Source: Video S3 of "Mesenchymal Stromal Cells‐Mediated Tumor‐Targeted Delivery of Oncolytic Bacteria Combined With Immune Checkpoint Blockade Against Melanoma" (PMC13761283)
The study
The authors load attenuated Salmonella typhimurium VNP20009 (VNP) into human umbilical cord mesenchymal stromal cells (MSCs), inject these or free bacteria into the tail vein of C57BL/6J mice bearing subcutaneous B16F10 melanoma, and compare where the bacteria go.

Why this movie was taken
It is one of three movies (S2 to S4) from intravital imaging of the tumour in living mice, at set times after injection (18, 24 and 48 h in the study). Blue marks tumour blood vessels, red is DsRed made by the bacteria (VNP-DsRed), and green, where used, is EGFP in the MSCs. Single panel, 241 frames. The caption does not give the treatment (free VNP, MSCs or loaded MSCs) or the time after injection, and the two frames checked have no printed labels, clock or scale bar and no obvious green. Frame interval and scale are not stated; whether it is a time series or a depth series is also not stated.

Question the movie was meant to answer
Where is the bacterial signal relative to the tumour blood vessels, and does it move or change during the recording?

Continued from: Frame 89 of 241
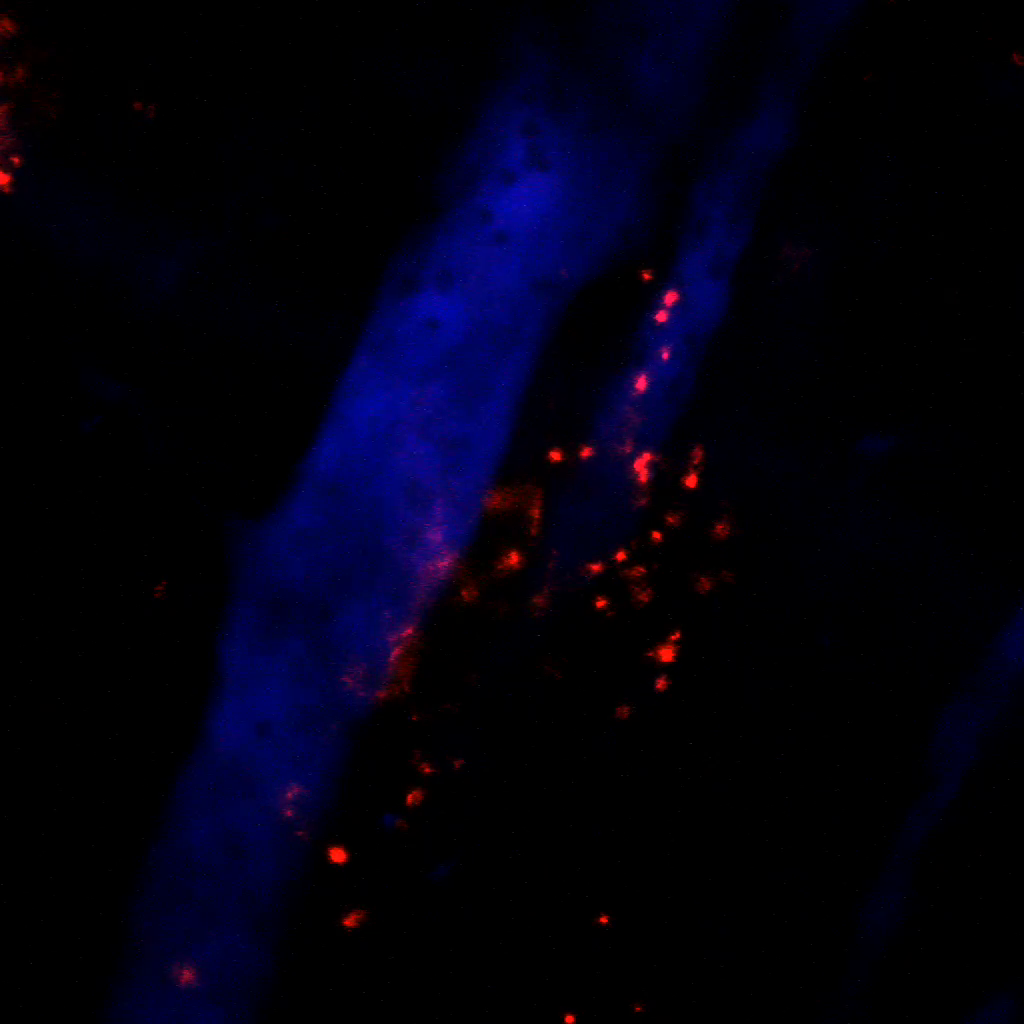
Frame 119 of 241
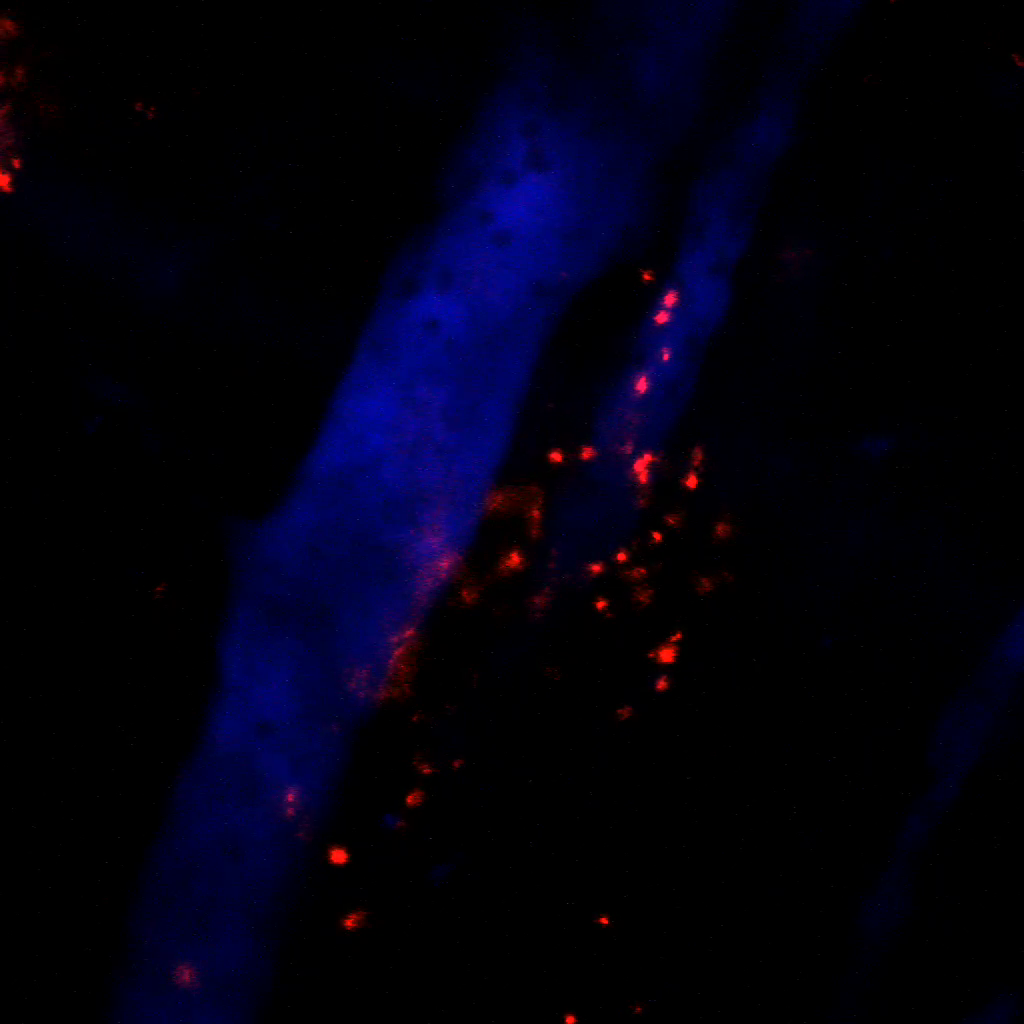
The bacteria remain lodged where they were, and nothing moves between vessel and tissue over this interval. DsRed puncta along the narrow vessel and in the perivascular tissue keep their positions and approximate brightness. The upstream weak deposit over the wide vessel now looks like a compact streak rather than scattered specks, another fluctuation at a fixed site.

In the narrow vessel, one dark gap beside the wall that faces away from the wide vessel has begun to creep along the vessel, away from its faint end, by a small fraction of its own diameter. Neighbouring gaps and DsRed puncta hold still. It could be a leukocyte crawling on the wall or a cell slipping in slow blood.

The wide vessel shows no growing leak: its label, probably a plasma tracer, stays sharply bounded, and the tissue around the bacteria remains dark. The bacteria outside therefore probably crossed earlier, or inside host cells, though slow leakage or a large tracer could escape notice. A few faint label specks in the tissue stay fixed and might be small vessels or phagocytes that took up tracer.

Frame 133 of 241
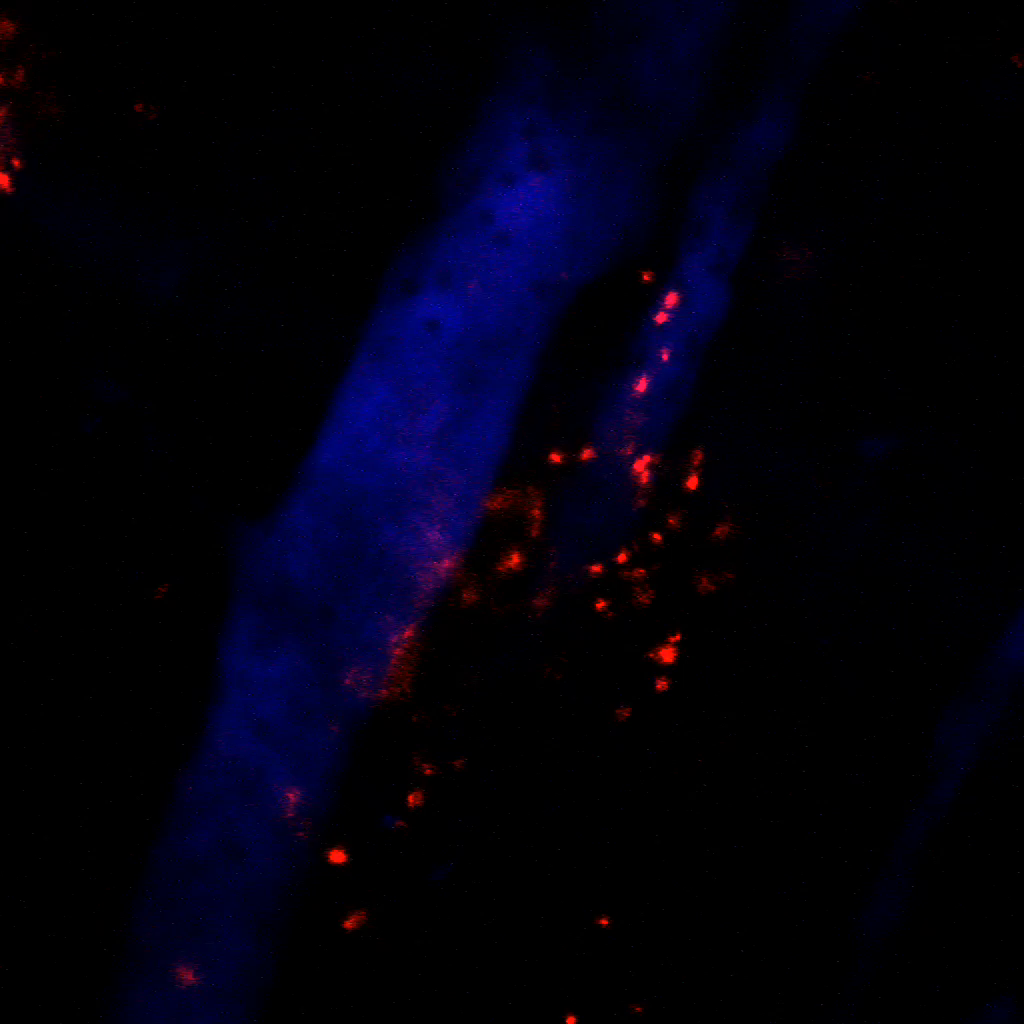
The bacteria remain held where they were: the DsRed puncta along the narrow vessel and in the perivascular tissue keep their positions and approximate brightness, and none visibly divides, leaves or crosses a vessel edge.

In the wide vessel, the weak DsRed-channel haze reaches slightly farther into the lumen as a fine speckle, but upstream of its base on the flank. Bacteria released into this blood would be carried the other way, so shedding is unlikely. The speckle coincides with a periodic refresh in the video encoding, and weak autofluorescence or spillover from the vessel label would be enough to supply it.

The upstream dark gaps persist while blood slides past, so those sites probably still hold arrested cells. Farther down, a broad dim patch in place of a sharper gap is probably just different blood cells passing, and does not show an adherent cell leaving.

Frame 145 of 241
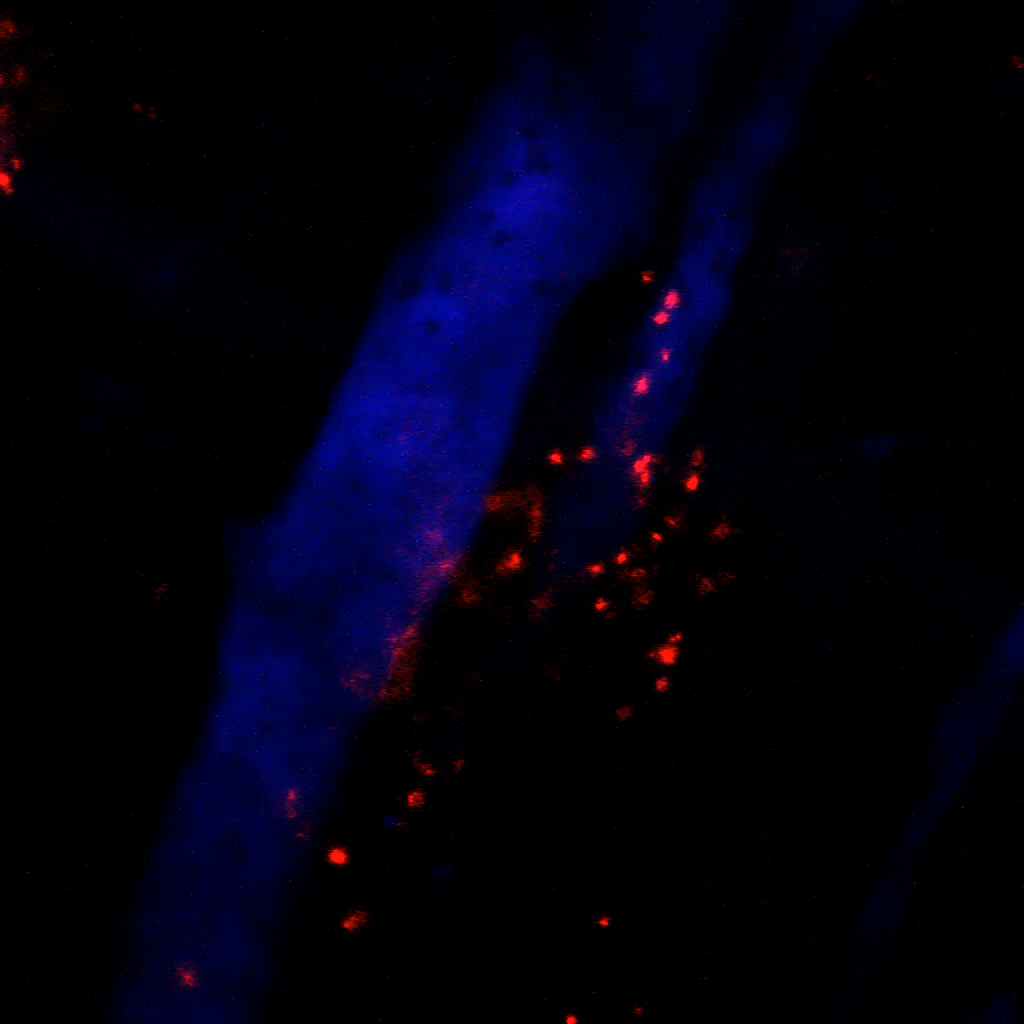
The bacteria stay lodged, with no net redistribution over these twelve frames. DsRed puncta along the narrow vessel and in the perivascular tissue keep their spacing and approximate brightness, so they are still probably held by the vessel wall, matrix or stationary host cells. The fine speckle that reached into the wide lumen in the last note has not advanced. It rises and falls around the same flank, which further weakens the idea that bacteria are being shed into the blood.

The upstream dark gaps in the wide vessel keep their arrangement, as arrested cells would. Farther down, blood makes the label unevenly dim as it passes, but against that moving pattern a few weaker dark sites stay fixed. Cells have therefore probably arrested along more of the vessel than the obvious upstream group.

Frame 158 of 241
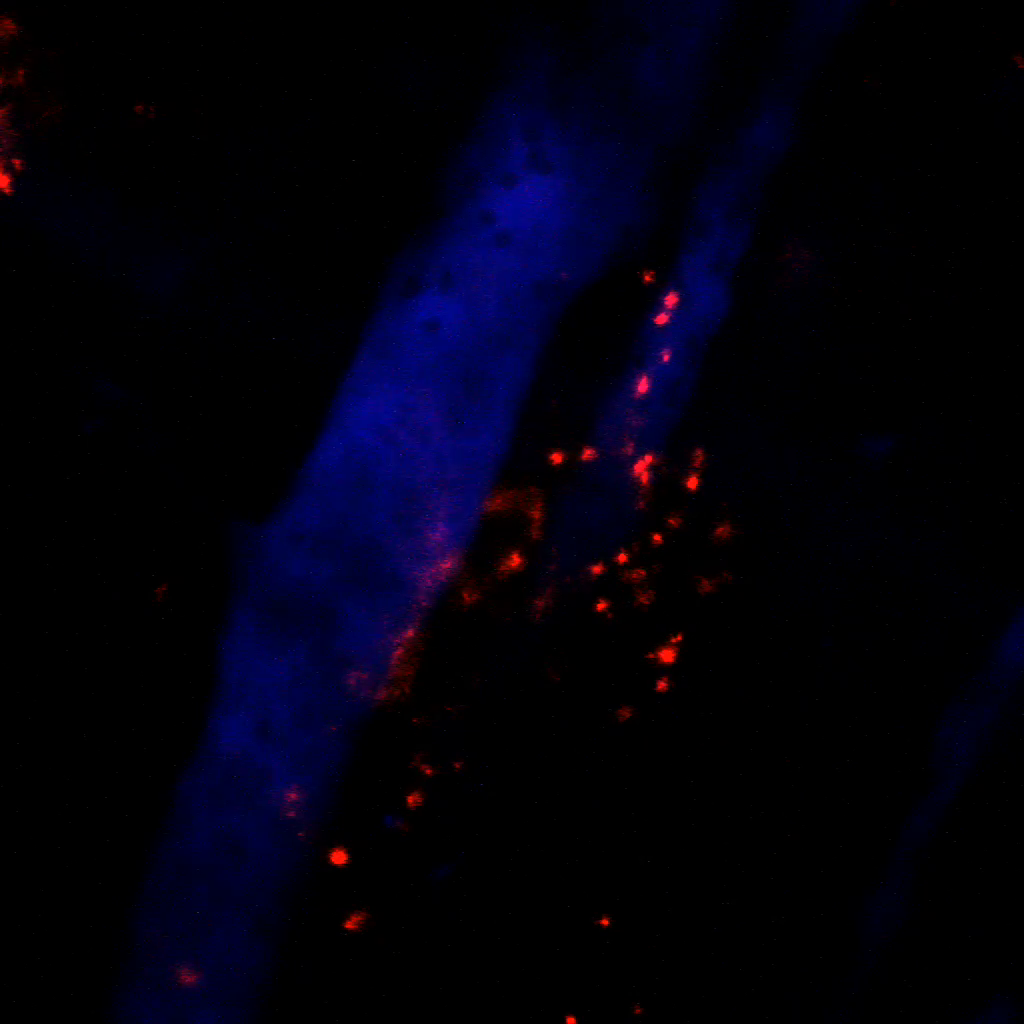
The bacteria stay fixed through these thirteen frames. DsRed puncta along the narrow vessel and in the perivascular tissue keep their spacing and approximate brightness, and none visibly divides or crosses a vessel edge. Retention by the wall, matrix or stationary host cells remains the likeliest explanation.

The weak DsRed-channel haze in the wide vessel alternates between broad speckle and a faint streak reaching upstream from the same flank. Because its base never moves and the streak points against the blood flow, it does not show bacteria being carried off. Light from a fixed source, altered by passing blood, explains it better.

The upstream dark gaps all persist, as arrested cells would, including the one near the edge facing the narrow vessel, which is faint in single frames but stays at its site across neighbouring ones.

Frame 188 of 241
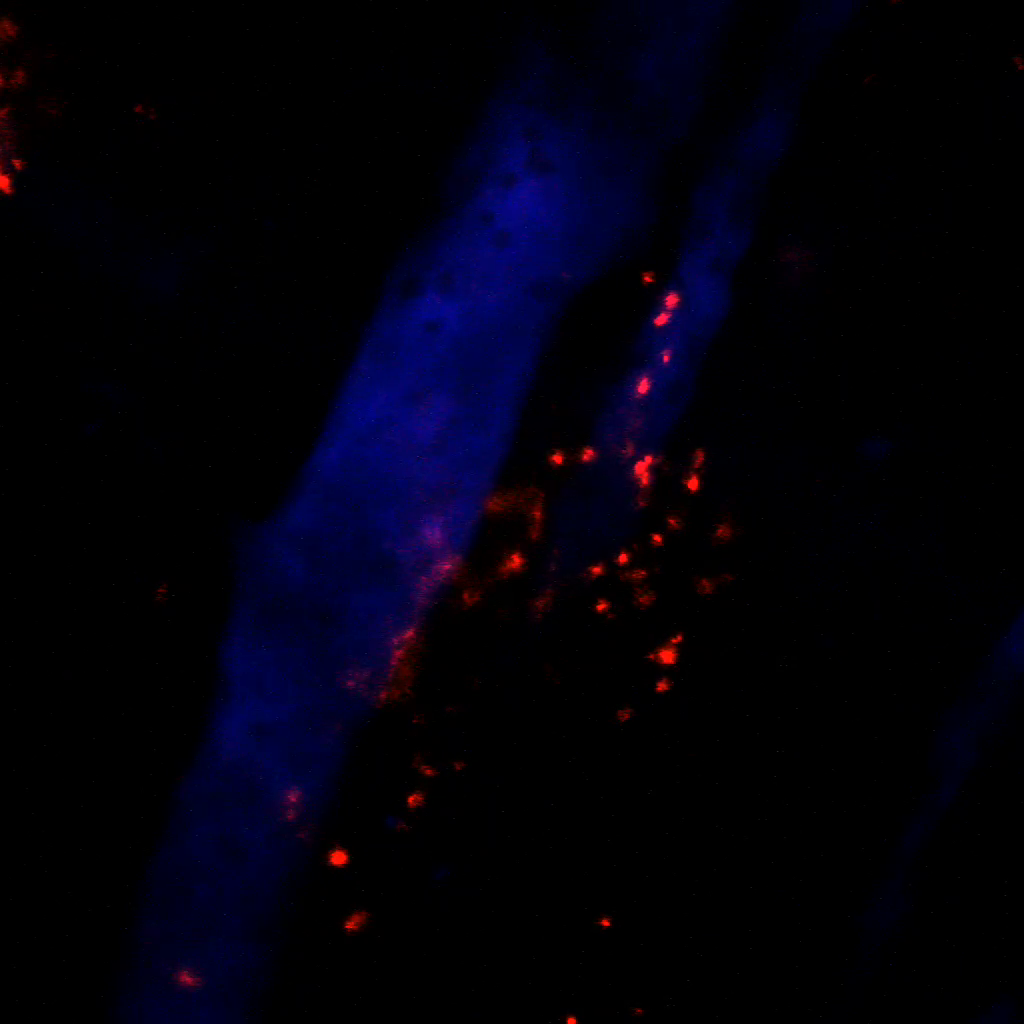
The bacteria remain lodged through this longer interval of thirty frames, with no net spread, growth or clearance. A second brief jerk of the whole tissue, near frame 174, carries bacteria, vessels and arrested cells together and lets them back within about three frames, which again fits tethering to the tissue. DsRed puncta along the narrow vessel and in the perivascular tissue keep their spacing and approximate brightness.

The upstream dark gaps in the wide vessel hold their arrangement, including the one facing the narrow vessel, which supports arrested cells there. In the narrow vessel, the dark gap that had begun to creep along the wall goes on doing so and has now moved by about half its own diameter, while the row of DsRed puncta beside it has not moved.

The DsRed-channel haze shifts from a streak to a patchier form around a fixed base, as blood passing over a fixed source would make it. That again gives no evidence of bacteria being shed into blood.

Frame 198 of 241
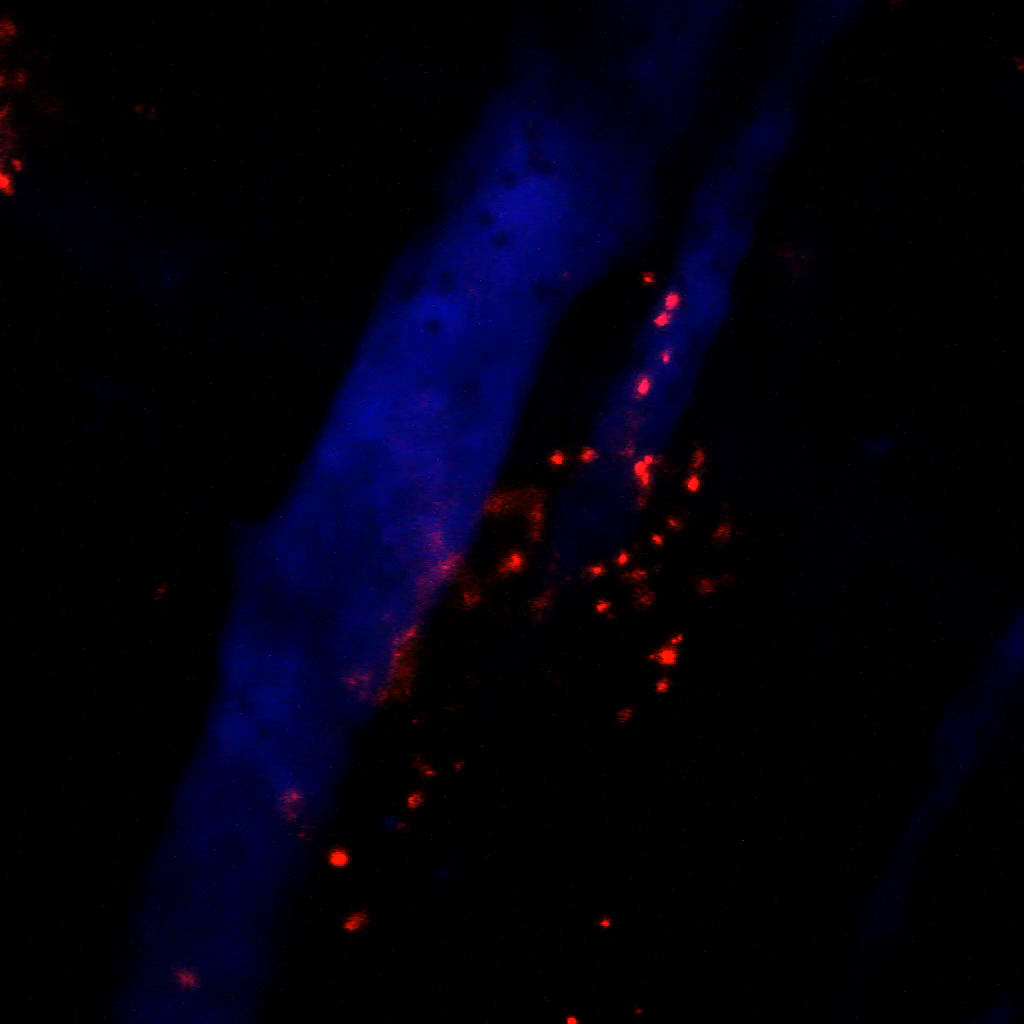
The bacteria remain lodged, with no visible spread, growth or clearance over these ten frames. DsRed puncta along the narrow vessel and in the perivascular tissue keep their spacing and approximate brightness, so stationary host cells, vessel wall or matrix still probably hold them.

In the wide vessel, the upstream dark gaps persist while blood streams past, as arrested cells would. The gap near the edge away from the narrow vessel looks softer in this single frame but keeps its darkness across neighbouring frames, so nothing suggests its cell is detaching. The label dims and recovers in all vessels and in the specks outside them together, which comes from illumination or detection and not from blood.

The DsRed-channel haze goes from a patch back to a thin streak on the same flank, within its usual flicker, so nothing indicates bacteria entering the blood.

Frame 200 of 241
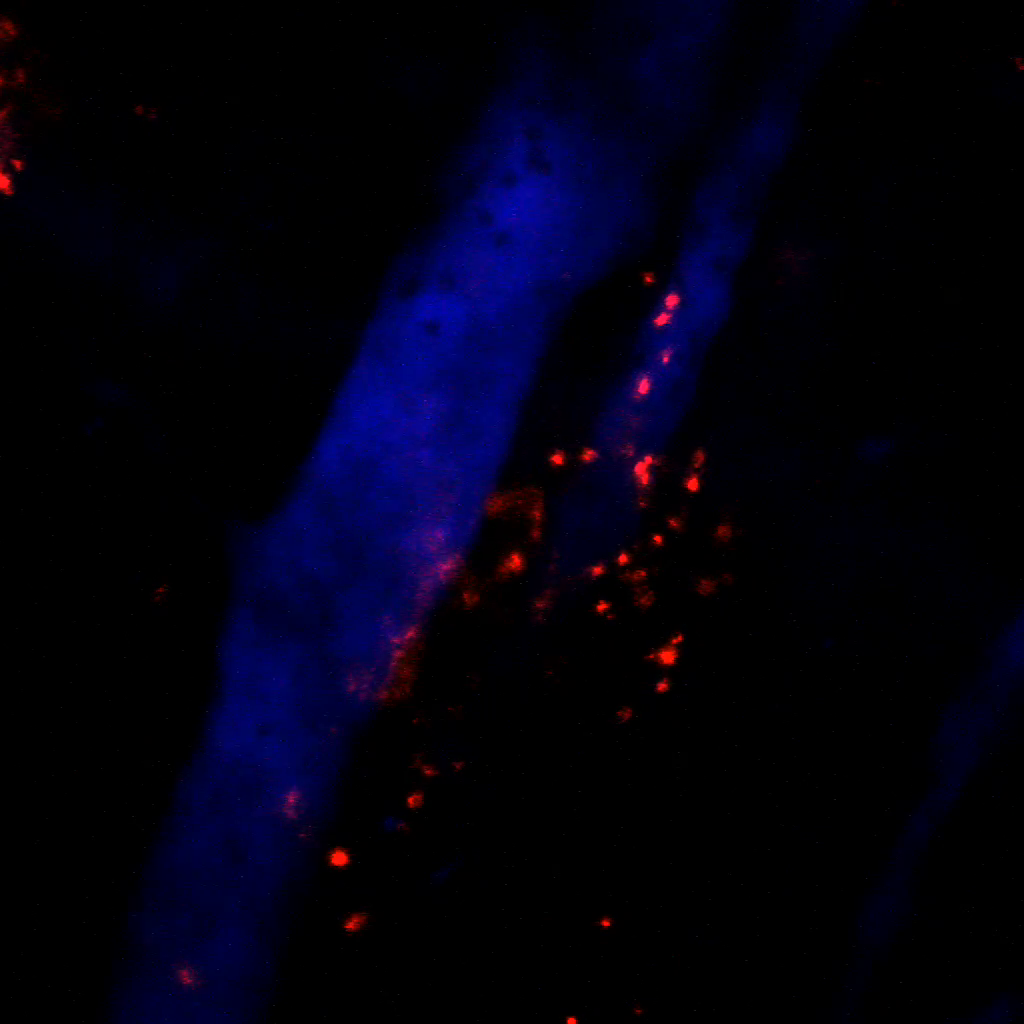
The bacteria show no real change across these two frame steps, while blood keeps advancing along the wide vessel. DsRed puncta along the narrow vessel and in the perivascular tissue keep their positions and approximate brightness, so the deposits still look held by vessel wall, matrix or stationary host cells.

In the wide vessel, the gap facing the narrow vessel is hard to see in this one frame, but it keeps its contrast over neighbouring frames; moving blood around it can mask so faint a site. The gap near the opposite edge is also still there. Both fit cells fixed to the wall.

The DsRed-channel haze broadens a little around its usual flank with its base in place, again within its frame-to-frame flicker. Nothing indicates bacteria entering the blood.

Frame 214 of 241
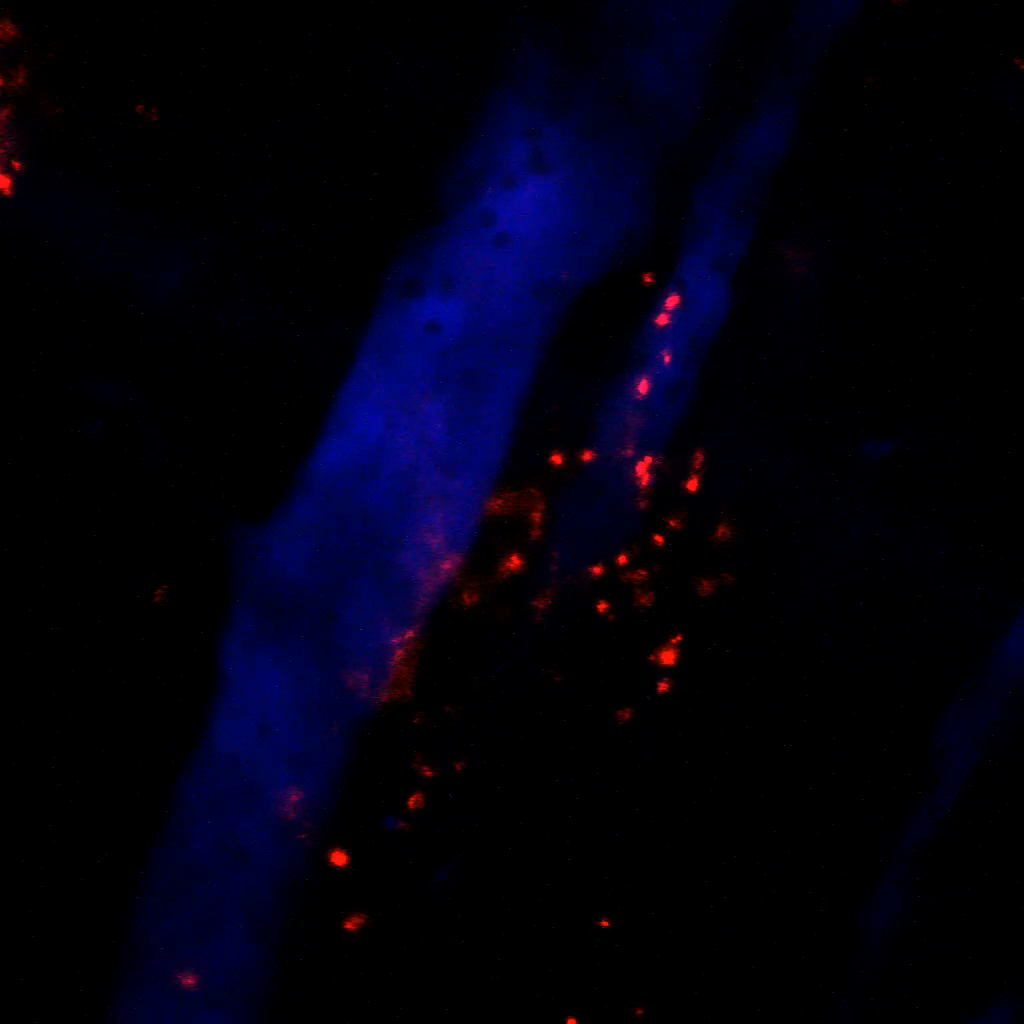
The bacteria stay lodged through these fourteen frames. DsRed puncta along the narrow vessel and in the perivascular tissue keep their spacing and approximate brightness, so vessel wall, matrix or stationary host cells still probably hold them.

The arrested cells in the wide vessel are staying too. The gaps near both edges remain at their sites, so there is no sign of exchange with the bloodstream even though blood moves past them in every frame. Holding against that flow takes firm adhesion, which in other tissues leukocytes achieve through integrins. In the narrow vessel, the creeping gap has gone a little farther from the vessel's faint end, the same way as before.

The DsRed-channel haze and the upstream weak deposit over the wide vessel change only within their usual flicker, giving no sign of bacteria entering the blood.

